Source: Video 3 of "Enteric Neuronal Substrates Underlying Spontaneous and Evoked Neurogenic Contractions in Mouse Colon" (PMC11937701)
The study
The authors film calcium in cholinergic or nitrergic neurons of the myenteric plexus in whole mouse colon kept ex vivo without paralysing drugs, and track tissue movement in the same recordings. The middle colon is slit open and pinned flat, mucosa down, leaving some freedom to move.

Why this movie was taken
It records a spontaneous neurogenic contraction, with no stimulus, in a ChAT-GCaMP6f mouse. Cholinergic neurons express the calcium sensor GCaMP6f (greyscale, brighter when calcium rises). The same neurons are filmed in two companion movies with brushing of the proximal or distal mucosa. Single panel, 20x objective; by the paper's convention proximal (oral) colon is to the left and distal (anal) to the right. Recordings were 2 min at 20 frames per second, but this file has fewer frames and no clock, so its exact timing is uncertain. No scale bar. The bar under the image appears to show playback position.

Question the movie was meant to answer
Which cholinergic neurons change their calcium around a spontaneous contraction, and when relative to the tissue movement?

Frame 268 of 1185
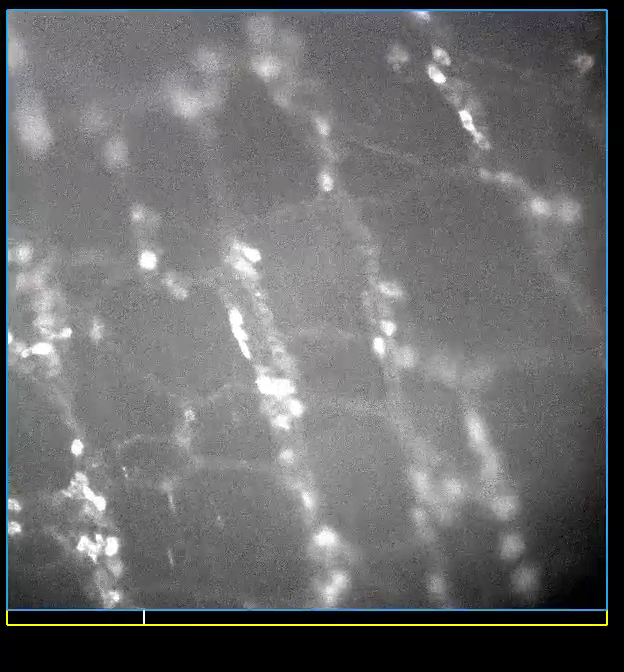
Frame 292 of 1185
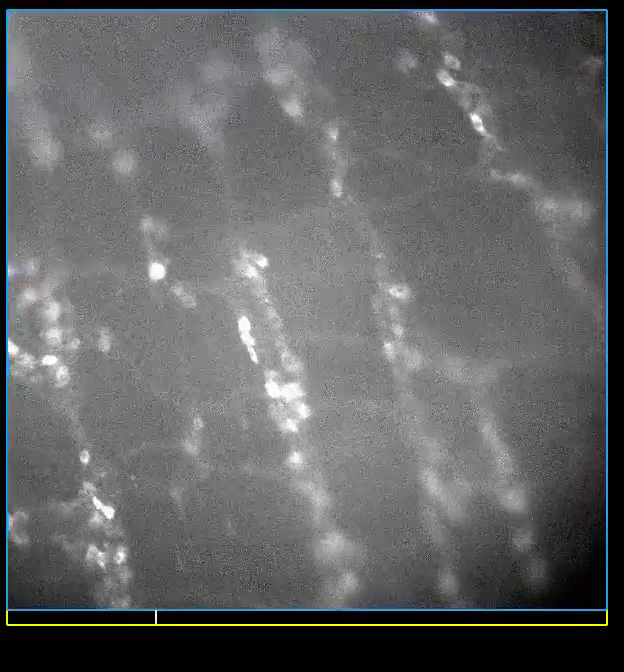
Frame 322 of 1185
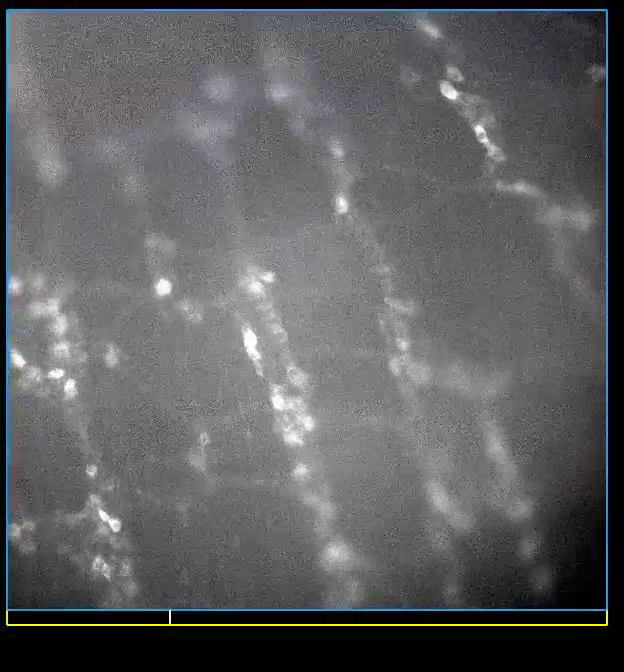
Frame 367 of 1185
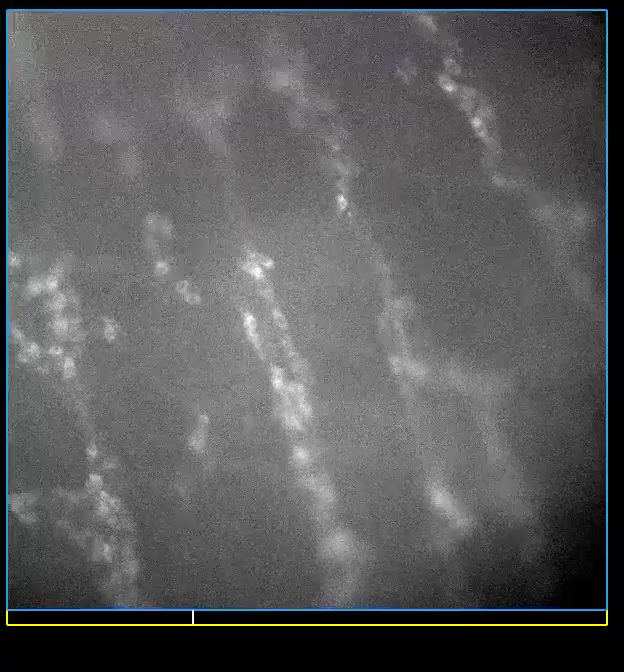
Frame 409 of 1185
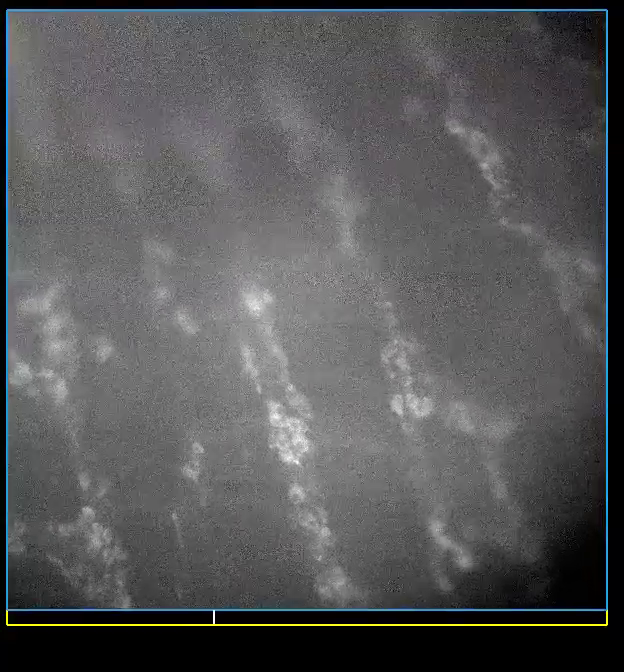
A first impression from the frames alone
The sheet makes its farthest circumferential excursion after most bright cholinergic cells have faded. Seen: the ganglia reverse between about 338 and 367, while several strands lose calcium. They then travel again in the direction of the earlier contraction, reach the farthest position among the frames shown near 406-409, and are back by 440. Spacing in the oral strand widens at the same time, so this is not simple local shortening. Inference: muscle elsewhere around the circumference may contract and pull the relaxing field, or a muscle-driven rebound may follow withdrawal of neural drive.

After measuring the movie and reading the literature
Late tissue swing after colon neurons go quiet
In one piece of mouse colon, the filmed patch made its farthest sideways swing after most of its cholinergic neurons had dimmed, in one spontaneous and two evoked contractions; the source paper already plots movement outlasting the calcium, and what pulls the tissue is not shown.

What pulls the tissue is not shown: the rest of the circumference and the muscle's own calcium are outside these movies, so the mechanism below is inference.

What is seen is solid. The patch reaches its farthest circumferential position late. All nine tracked landmarks swing out together from the trough at frame 369 and peak at 409-413, the farthest point of the file; by 433-441 the sheet is back to the trough level and then relaxes. Mean cholinergic calcium peaks at 277, has halved by 333 and is at about 10% at 411. By ganglion, six of nine keep 11% or less of their rise at 413. Three keep more, and two of them brighten slightly during the swing; in crops this looks like refocusing, but calcium is not excluded.

Is the swing a renewed local squeeze? Net length does not fall: it changes by +1.6% between the shortest moment (353) and 413, and +0.8% during the swing. This is no larger than ordinary phasic ripple, and 10 or 11 of 28 landmark pairs shorten. So the late swing occurs without net shortening; clear re-lengthening is not established here.

The same tissue was filmed in two brush-evoked contractions. Both repeat the order calcium peak, shortest length, farthest position. In mmc4 11 of 12 landmarks peak late, with 30 of 38 pairs lengthening; in mmc5 only 6 of 11 landmarks peak late, with 28 of 35 pairs lengthening. The single other cholinergic tissue tracked, mmc2, does not show it on this axis. The claim covers three contractions of one tissue.

Uneven tension around a loosely pinned sheet, with muscle elsewhere pulling the waning patch, fits best (about 0.4). Returning myogenic phasic contractions are close behind (about 0.3): the interval, size and strain phase do not match here, but the timing does in mmc4. Local contraction in part of the field, rebound and artefact remain less likely.

The paper already plots the main fact. In Figure 5C movement stays high with late bumps after calcium has decayed in all three trace pairs; Figure 10B also has a late excursion near calcium baseline; Figure 4B shows cells active past the main excursion. The text says early and middle responders last about 86% and 64% of the contraction. The nearest outside paper opened, PMC4639702, already maps distortion separately from displacement. What is left is a small measured caution: displacement late in a contraction need not mean local shortening.

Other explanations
1. Myogenic phasic contraction on top of the decaying neurogenic one (about 0.3). For: phasic waves recur about every 43 frames afterwards; mmc4 late peaks at 591, 627, 661; mmc1 caption reports their return. Against: the late peaks here are 72 frames apart; the swing is about 37 px versus 5-10 px for later phasic waves; downward motion goes with lengthening in phasic periods (r 0.37 to 0.93) but not in the late windows (-0.02, -0.31, 0.07).
2. Renewed local shortening, neurally driven or not (about 0.15). For: 11 of 28 pairs shorten during the swing, an 0.8% dip at 373-377, contrast rises in ganglia B and E. Against: net length does not fall; no new filled bright cells in the 5 ganglia cropped. Nitrergic cells are unseen.
3. Rebound after withdrawal of drive (about 0.1): not separable here.
4. Stage or sheet drift, splice or focus artefact (about 0.05). Against: recurs in separate recordings, with landmarks moving by different amounts. Focus does change during the window.

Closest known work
PMC11937701 (source, passages opened): nearest. Same order of calcium decay and late movement in traces; does not separate carried displacement from local length.
PMC4639702 (passages opened): mouse colon GCaMP3 with distortion maps, separate circular and longitudinal displacement and CMMC calcium; says contraction and relaxation are never uniform across the field. No late swing after calcium decay in the passages read.
PMC3622892 (passages opened): separates active from passive muscle states, including elongation transmitted from another site; no neuronal imaging.
PMC7418536 and PMC8355373: search hits only, not opened.
Left as new: a landmark-level measurement, in one tissue, that the late swing comes without net local shortening.

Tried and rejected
The earlier claim of clear local re-lengthening of about 3% is narrowed: with 9 landmarks it is 1.6%, and 0.8% during the swing. "Moves as one" is narrowed for mmc5 (6 of 11). The next-phasic-wave reading was not rejected outright; it fails on interval, size and strain phase here, but fits mmc4 timing. Contrast rise near 400 is probably refocusing, not proven. No splice seen (3 near-duplicate pairs among 592). Tracking checks gave no output and were replaced by; mmc6 fits failed.

